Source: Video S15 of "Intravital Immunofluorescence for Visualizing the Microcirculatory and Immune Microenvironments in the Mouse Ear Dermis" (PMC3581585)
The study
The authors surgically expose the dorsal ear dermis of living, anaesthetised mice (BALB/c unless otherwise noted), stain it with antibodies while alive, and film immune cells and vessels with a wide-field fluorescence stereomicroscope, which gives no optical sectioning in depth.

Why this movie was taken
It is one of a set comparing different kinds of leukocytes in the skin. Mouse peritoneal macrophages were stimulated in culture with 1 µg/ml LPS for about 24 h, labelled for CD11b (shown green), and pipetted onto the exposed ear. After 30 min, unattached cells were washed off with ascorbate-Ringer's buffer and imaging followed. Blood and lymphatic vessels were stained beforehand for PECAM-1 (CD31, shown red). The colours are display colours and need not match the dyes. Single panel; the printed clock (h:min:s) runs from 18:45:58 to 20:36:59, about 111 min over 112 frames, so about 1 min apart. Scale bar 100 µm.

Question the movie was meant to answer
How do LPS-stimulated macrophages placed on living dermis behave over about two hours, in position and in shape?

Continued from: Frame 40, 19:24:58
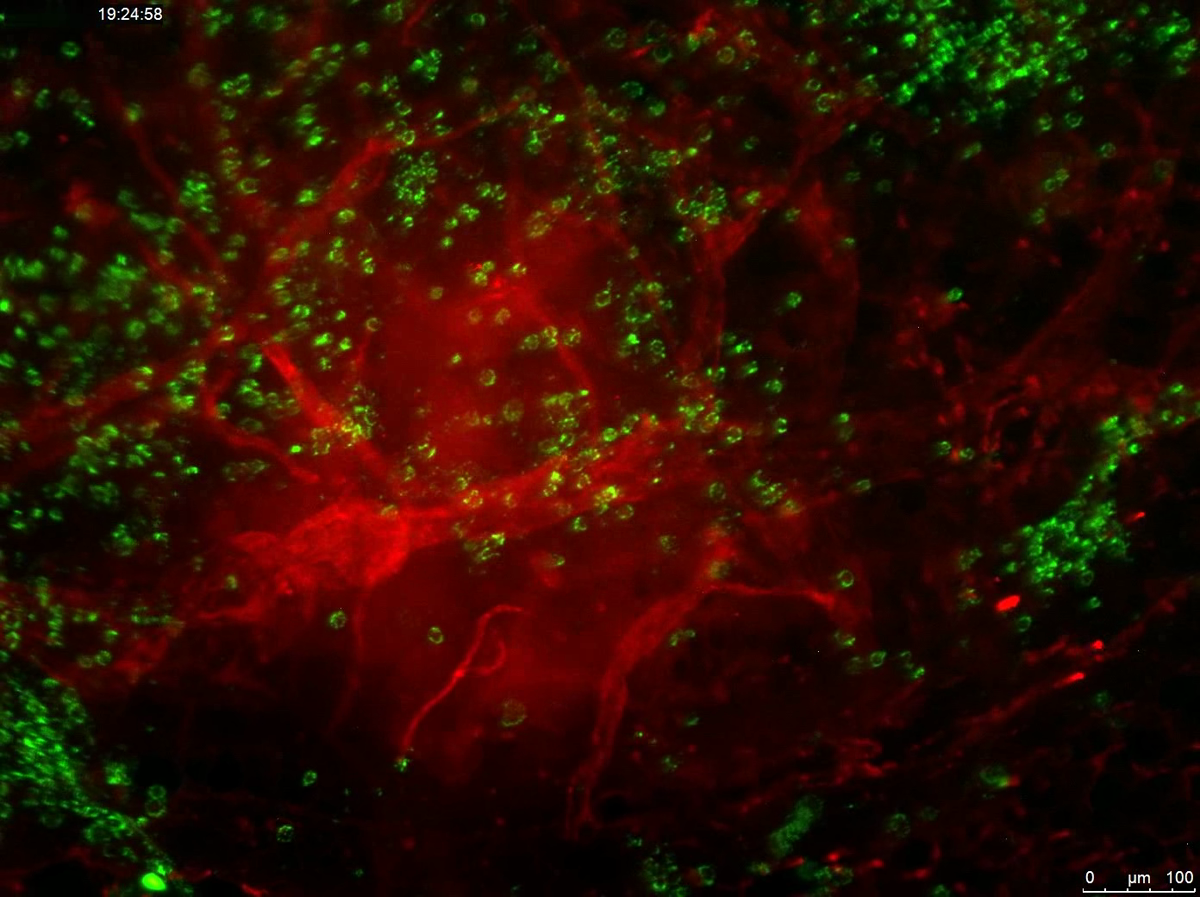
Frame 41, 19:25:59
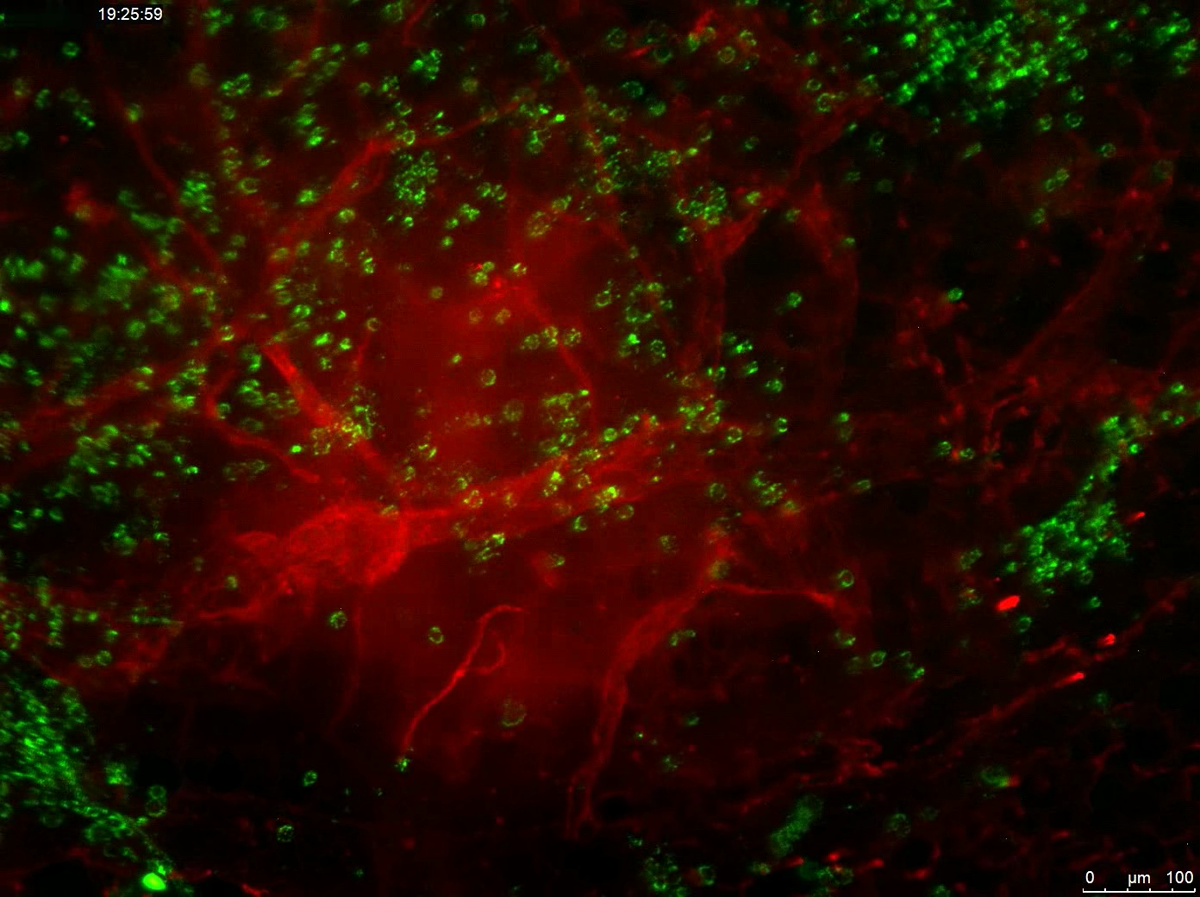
The probable host leukocyte near the dense macrophage cluster turns again. Its PECAM-1-channel body moves about 12 µm, away from both its stationary neighbour and the bright body beside the single macrophage. Those two hold still, so the cell itself is moving. Over the last four minutes its steps have pointed in different directions within an area only about 25 µm across, which is more like local probing than a directed run. The cell may be repeatedly rebuilding its actin-rich front, perhaps confined by collagen or a vessel wall. With one image per minute, local adhesion that swings the body around cannot be excluded, but a steady chemotactic pull looks unlikely over this interval.

The macrophages keep their spacing and round, patchy CD11b rims at 40 minutes, both along the large vessel and between vessels. The PECAM-1-stained vessels keep their calibre.

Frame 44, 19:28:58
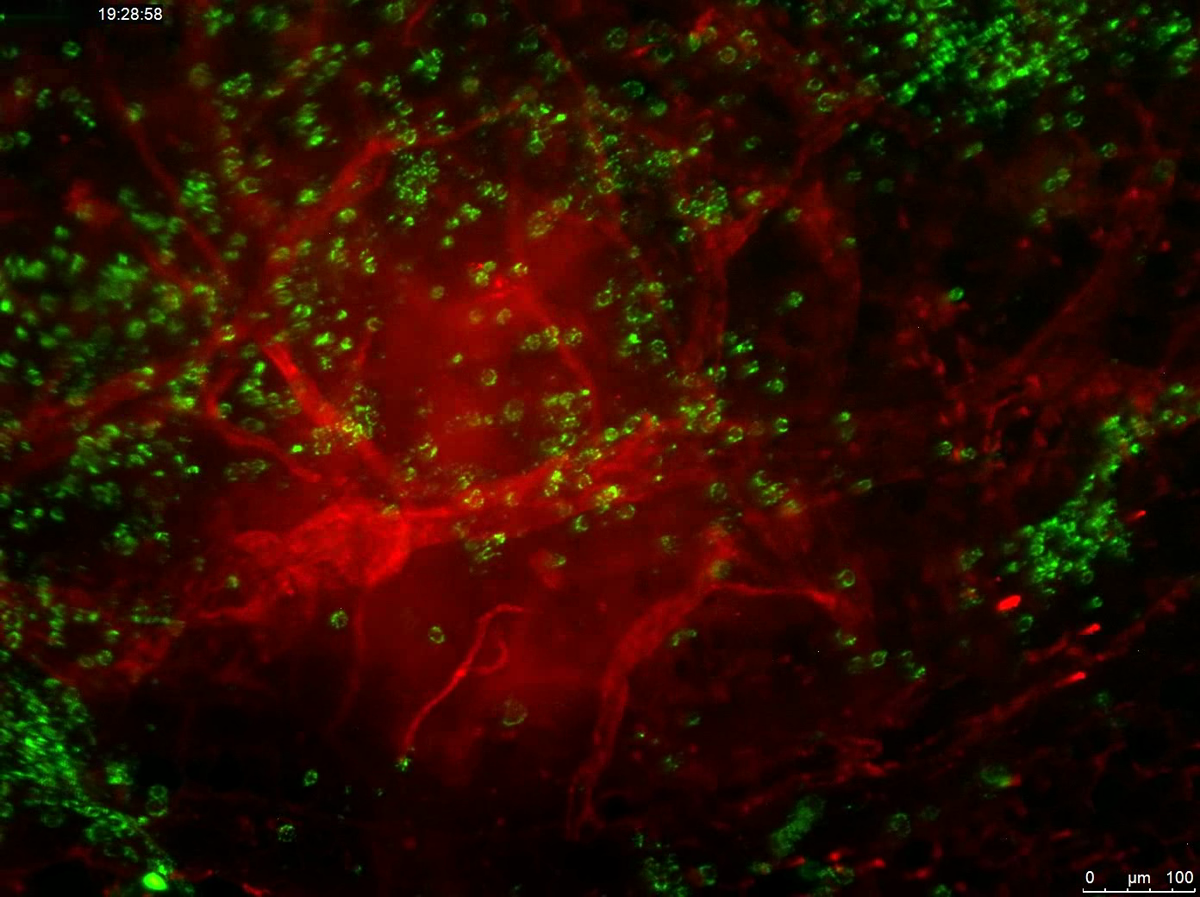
The probable host leukocyte near the dense macrophage cluster keeps moving while curving round in a tight turn. Its PECAM-1-channel body covers about 8–11 µm in each of the three minutes, with no pause, but swings from heading toward the cluster to heading back toward the bright body beside the single macrophage. It ends about 19 µm from its start, at about the same distance from its stationary neighbour. Those two bodies stay put, so the cell is moving itself. Such a curve makes back-and-forth recoil along one fixed line unlikely, and fits an amoeboid cell whose actin-rich front keeps working while its direction drifts, as in a local search. A loose rear tether remains possible, and a step toward the bright body is not evidence of attraction.

The macrophages stay anchored, with the same spacing and round, patchy CD11b rims at 43 minutes. The PECAM-1-stained vessels keep their calibre, so neither cells nor vessels show a response to the leukocyte's activity.

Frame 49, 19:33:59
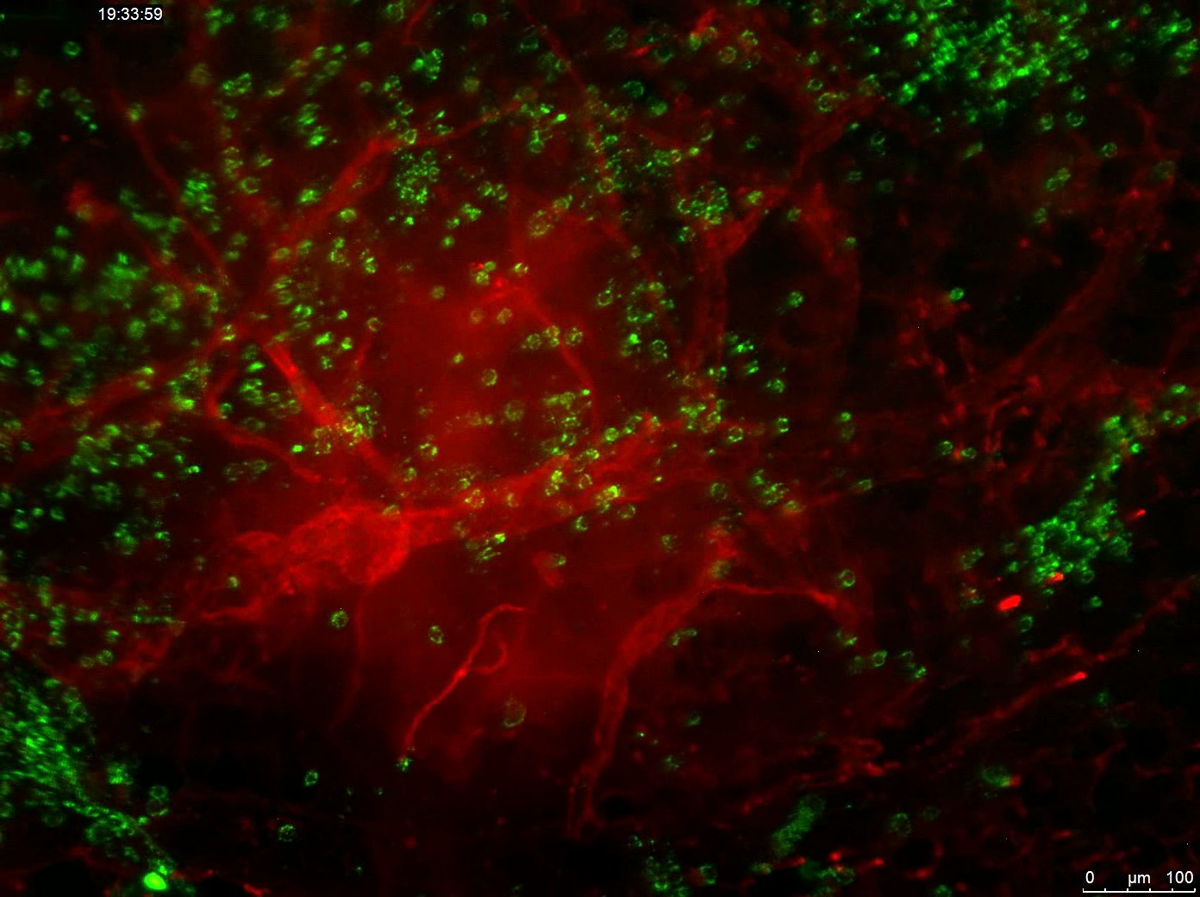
The probable host leukocyte has left its local search and crawled up to the edge of the dense macrophage cluster. Its PECAM-1-channel body moves 12–14 µm in each of the first three minutes, overlaps the edge of a single macrophage on the way, then takes its longest step, about 22 µm, to the cluster. Net displacement is about 55 µm along a path near 73 µm, averaging about 15 µm/min. It ends about twice as far from its stationary neighbour as it began, which makes the loose rear tether I left open unlikely. The switch from probing to a more persistent run fits an amoeboid cell whose actin-rich front has stabilised, perhaps along a collagen track or toward a cue. Reaching the cluster could reflect macrophage-derived chemokines, but one cell's path cannot distinguish that from chance, especially as the cell had come out of this cluster earlier.

The macrophages show no visible response: at 48 minutes, those in the cluster, the single one just touched and those along the vessels keep their spacing and CD11b rims. The vessels keep their calibre.

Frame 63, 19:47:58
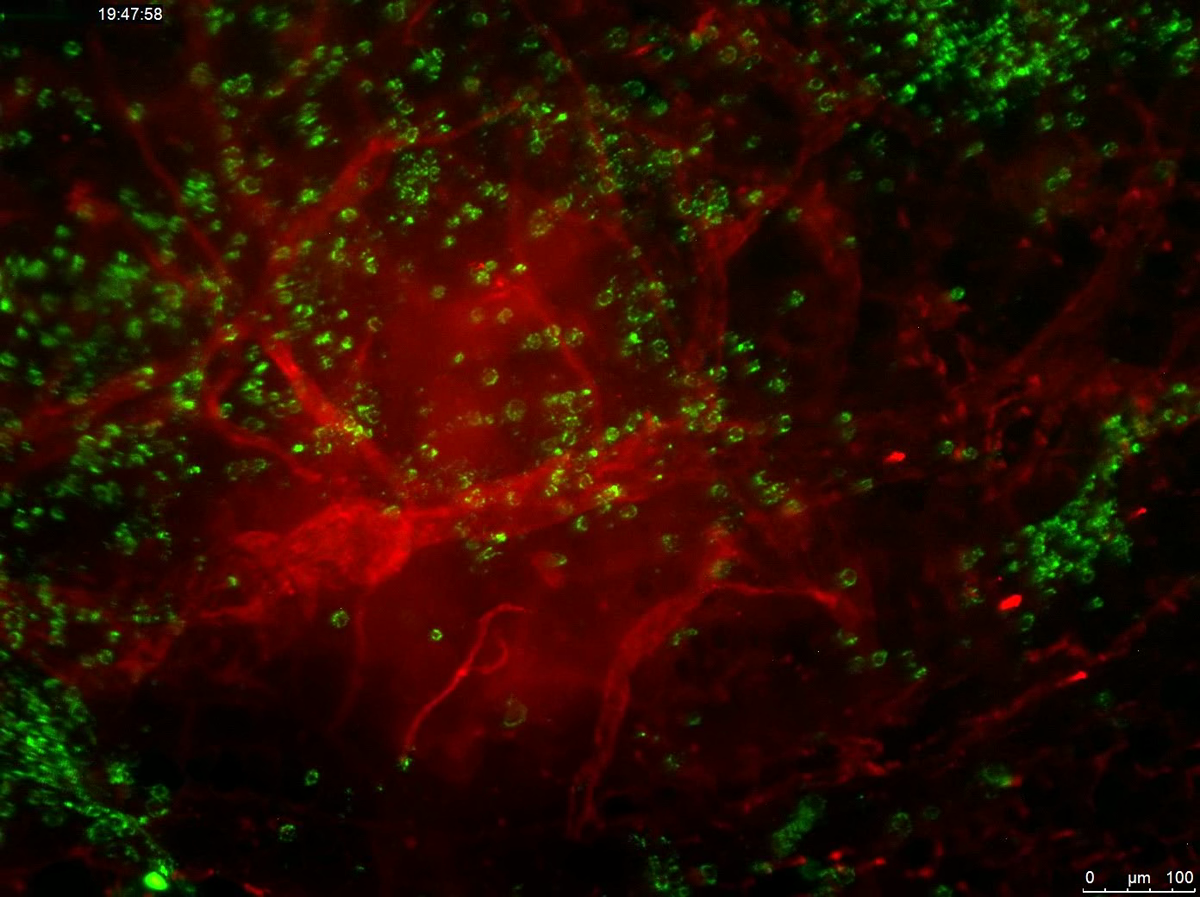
The probable host leukocyte has turned away from the dense macrophage cluster and settled into a long, directed crawl. Its PECAM-1-channel body travels about 180 µm net in 14 minutes, along a gently curved path near 200 µm. No sampled interval shows a halt; speed is mostly 10–17 µm/min, exceeding 20 µm/min in the last minute. Such persistence suggests stable front–rear polarity, guided perhaps by a collagen track or soluble cue. Leaving the cluster weakens my earlier suggestion that its chemokines were drawing the cell in. For about six minutes the body resolves into two parallel bright parts about 9 µm apart, before becoming compact again. One cell forking around a matrix fibre, uneven surface label, or two cells moving together could each explain this.

The leukocyte touches or passes close to single macrophages without displacing them, and at 62 minutes most still hold their places and rims. One isolated macrophage beside the slender looped vessel, far from the leukocyte, contracts from an open ring to a compact bright body. Its total CD11b signal hardly changes, so the label is drawn together rather than lost. Cell contraction or rounding, antibody-driven clustering, or death could cause it.

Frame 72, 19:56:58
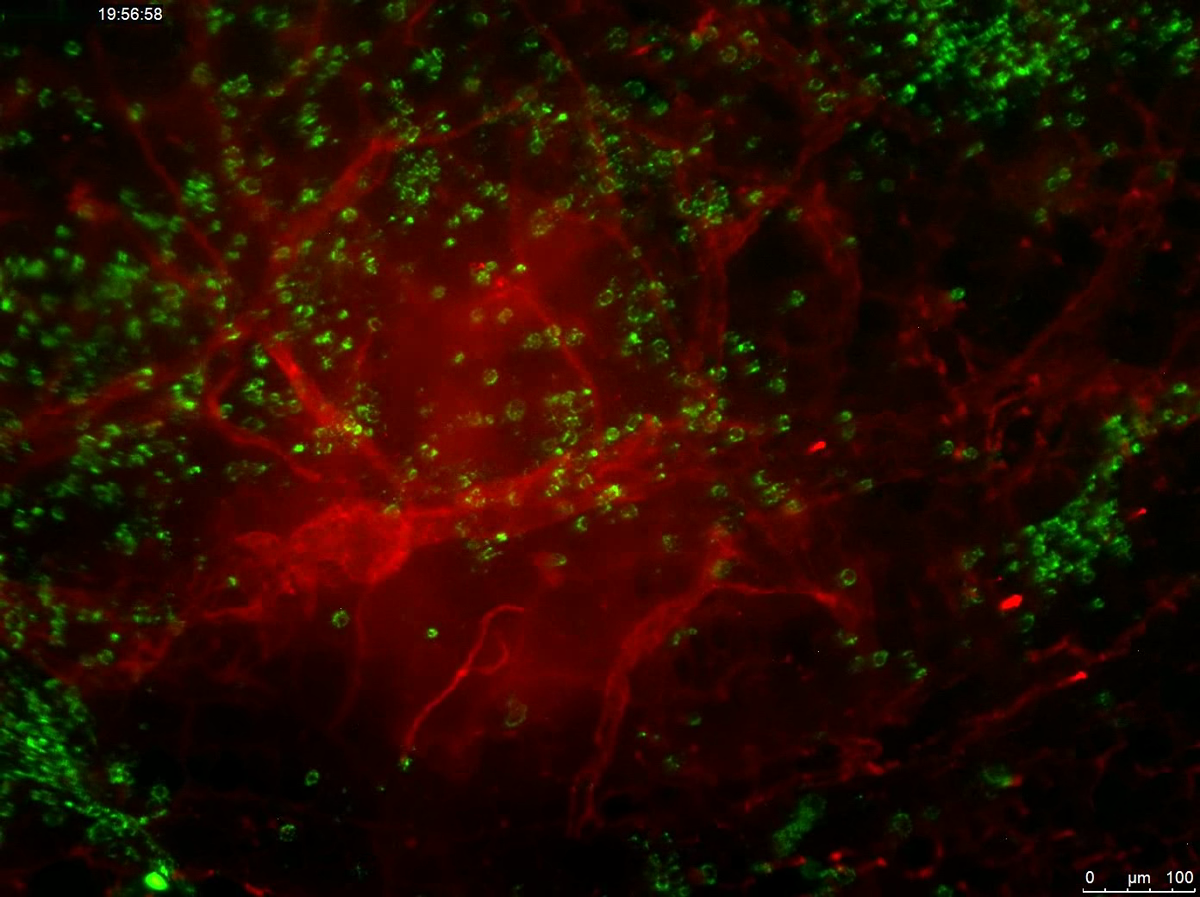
The probable host leukocyte still crawls, but its long directed run has given way to an arched path and then a brief reversal. Its PECAM-1-channel body slows at first to about 4 µm/min, recovers to roughly 9–20 µm/min, bends around a single macrophage, and in the last minute steps back roughly 9 µm. Net displacement is about 70 µm along a path near 115 µm. The cell has probably kept its actin-driven motility while repeatedly reorienting its front, as in search without a strong steady cue. Matrix fibres deflecting it could look the same.

At the top of the arc it overlaps the edge of that macrophage, then moves on within two minutes. Lasting adhesion is therefore unlikely, though they may lie at different depths. The macrophage keeps its place and round CD11b rim, and almost all others do likewise at 71 minutes. Even a close pass does not prompt visible polarisation. The bright body by the dense cluster and the vessels also stay in place.

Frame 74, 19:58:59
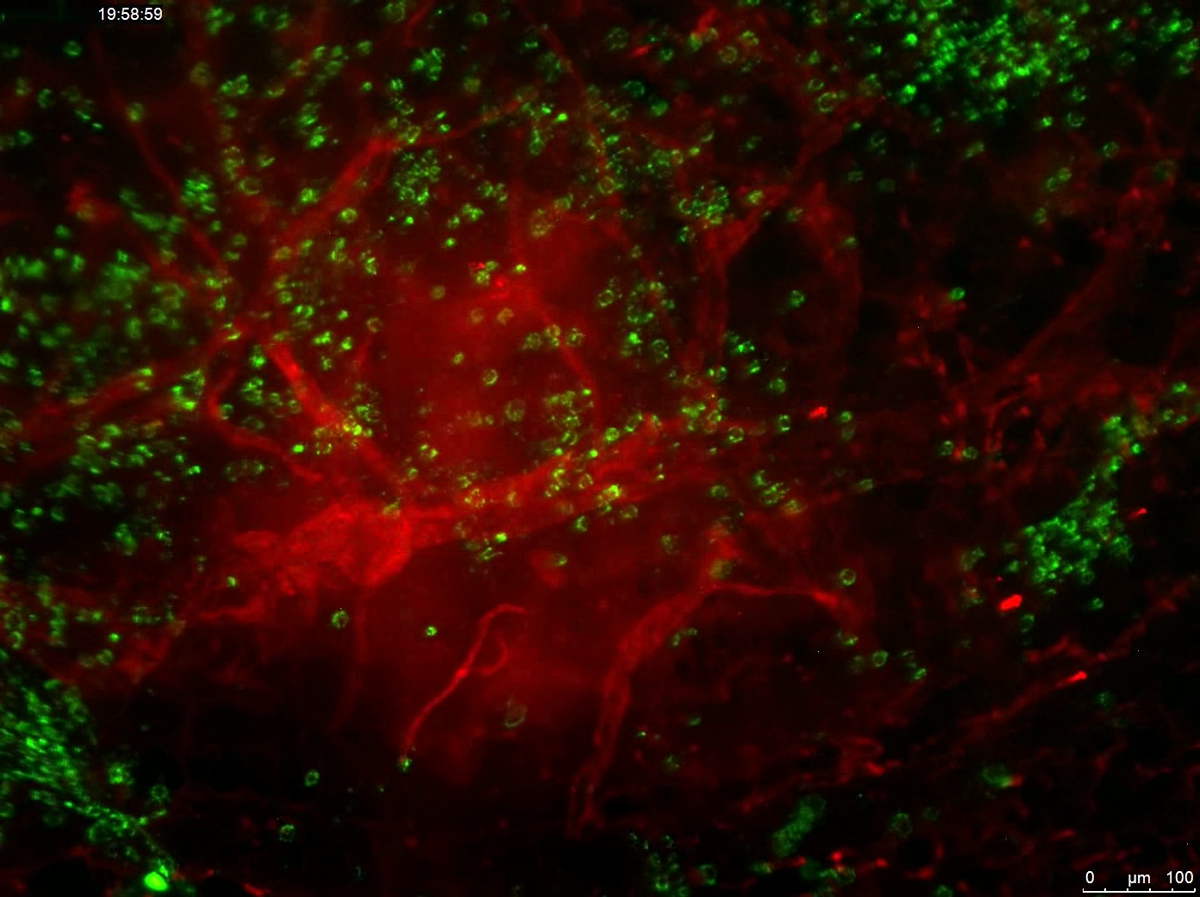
The probable host leukocyte has recovered from its brief reversal and is crawling steadily again, now into the gap between two single macrophages. Its PECAM-1-channel body covers about 14 µm in the first minute and about 18 µm in the second. The two steps run in nearly the same direction, giving a net displacement near 30 µm. The previous step back was therefore probably a short reorientation, with the cell rebuilding a dominant actin-rich front and regaining speed within a minute. The body stays short and elongated, as expected for amoeboid crawling, but two steps cannot show whether a cue, a matrix track or intrinsic polarity is guiding it.

The macrophages flanking the gap, roughly 25–30 µm from the leukocyte, neither shift nor extend toward it. At 73 minutes, the others also keep their positions and rounded CD11b rims, and the bright body by the dense cluster stays put. The bulbous vessel looks softer, but its calibre is unchanged, so focus is the likelier explanation.

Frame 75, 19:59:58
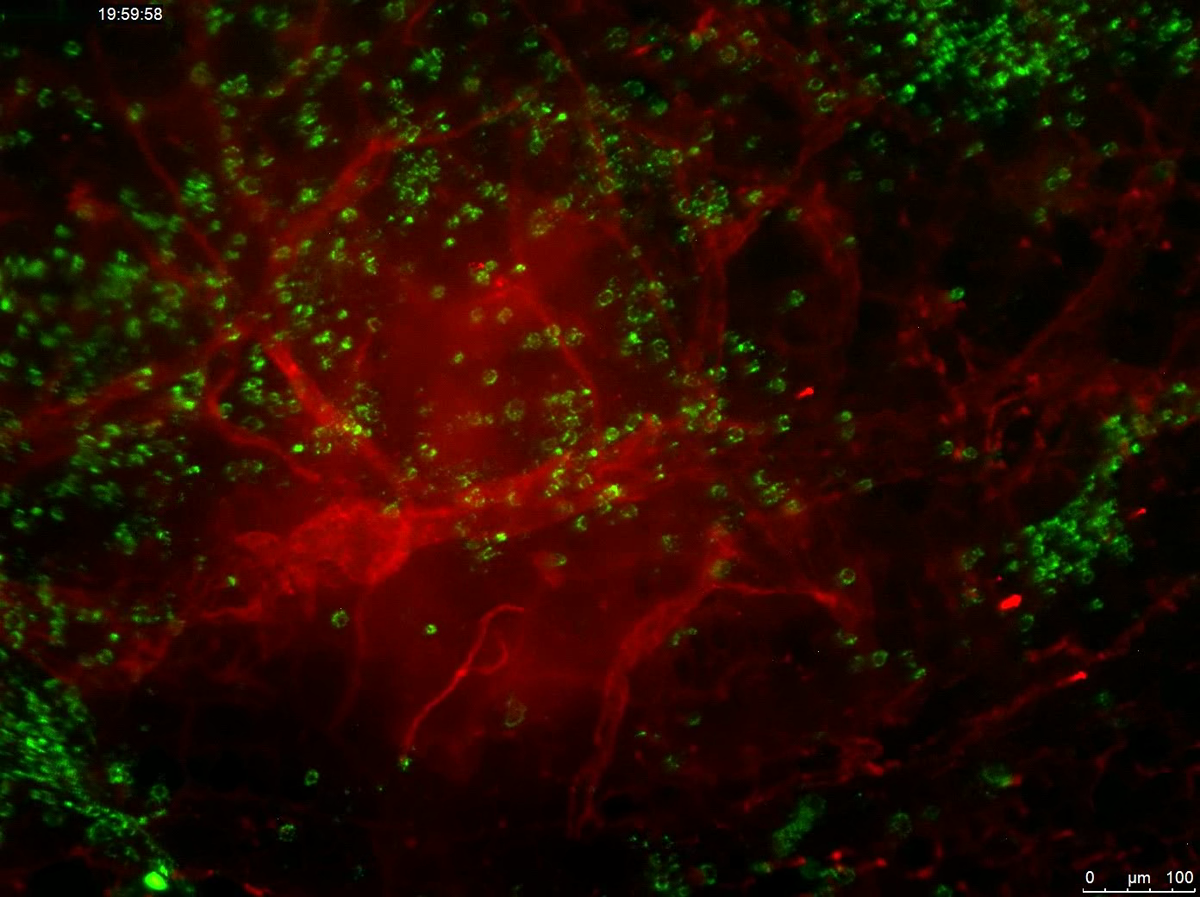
The probable host leukocyte keeps crawling at the fast end of its range, its PECAM-1-channel body shifting about 20 µm in one minute as it passes through the space among single macrophages. This third long step in a row, and the fastest of the three, makes the earlier reversal look more like a brief reorientation than the start of renewed local probing. A dominant actin-rich front has probably held for at least three minutes, since local probing would have spent such steps in cancelling directions. The body's elongation does not show which way it faces, because stationary bright bodies are drawn out along nearly the same axis, probably by the optics. One image per minute cannot show which end leads.

The nearest macrophages, about 25–35 µm away, neither shift nor extend toward it. At 74 minutes, those along the large vessel and in clusters also keep their spacing and rounded, patchy CD11b rims. The bright body by the dense cluster stays put, so tissue drift does not explain the leukocyte's step. The vessels keep their calibre.

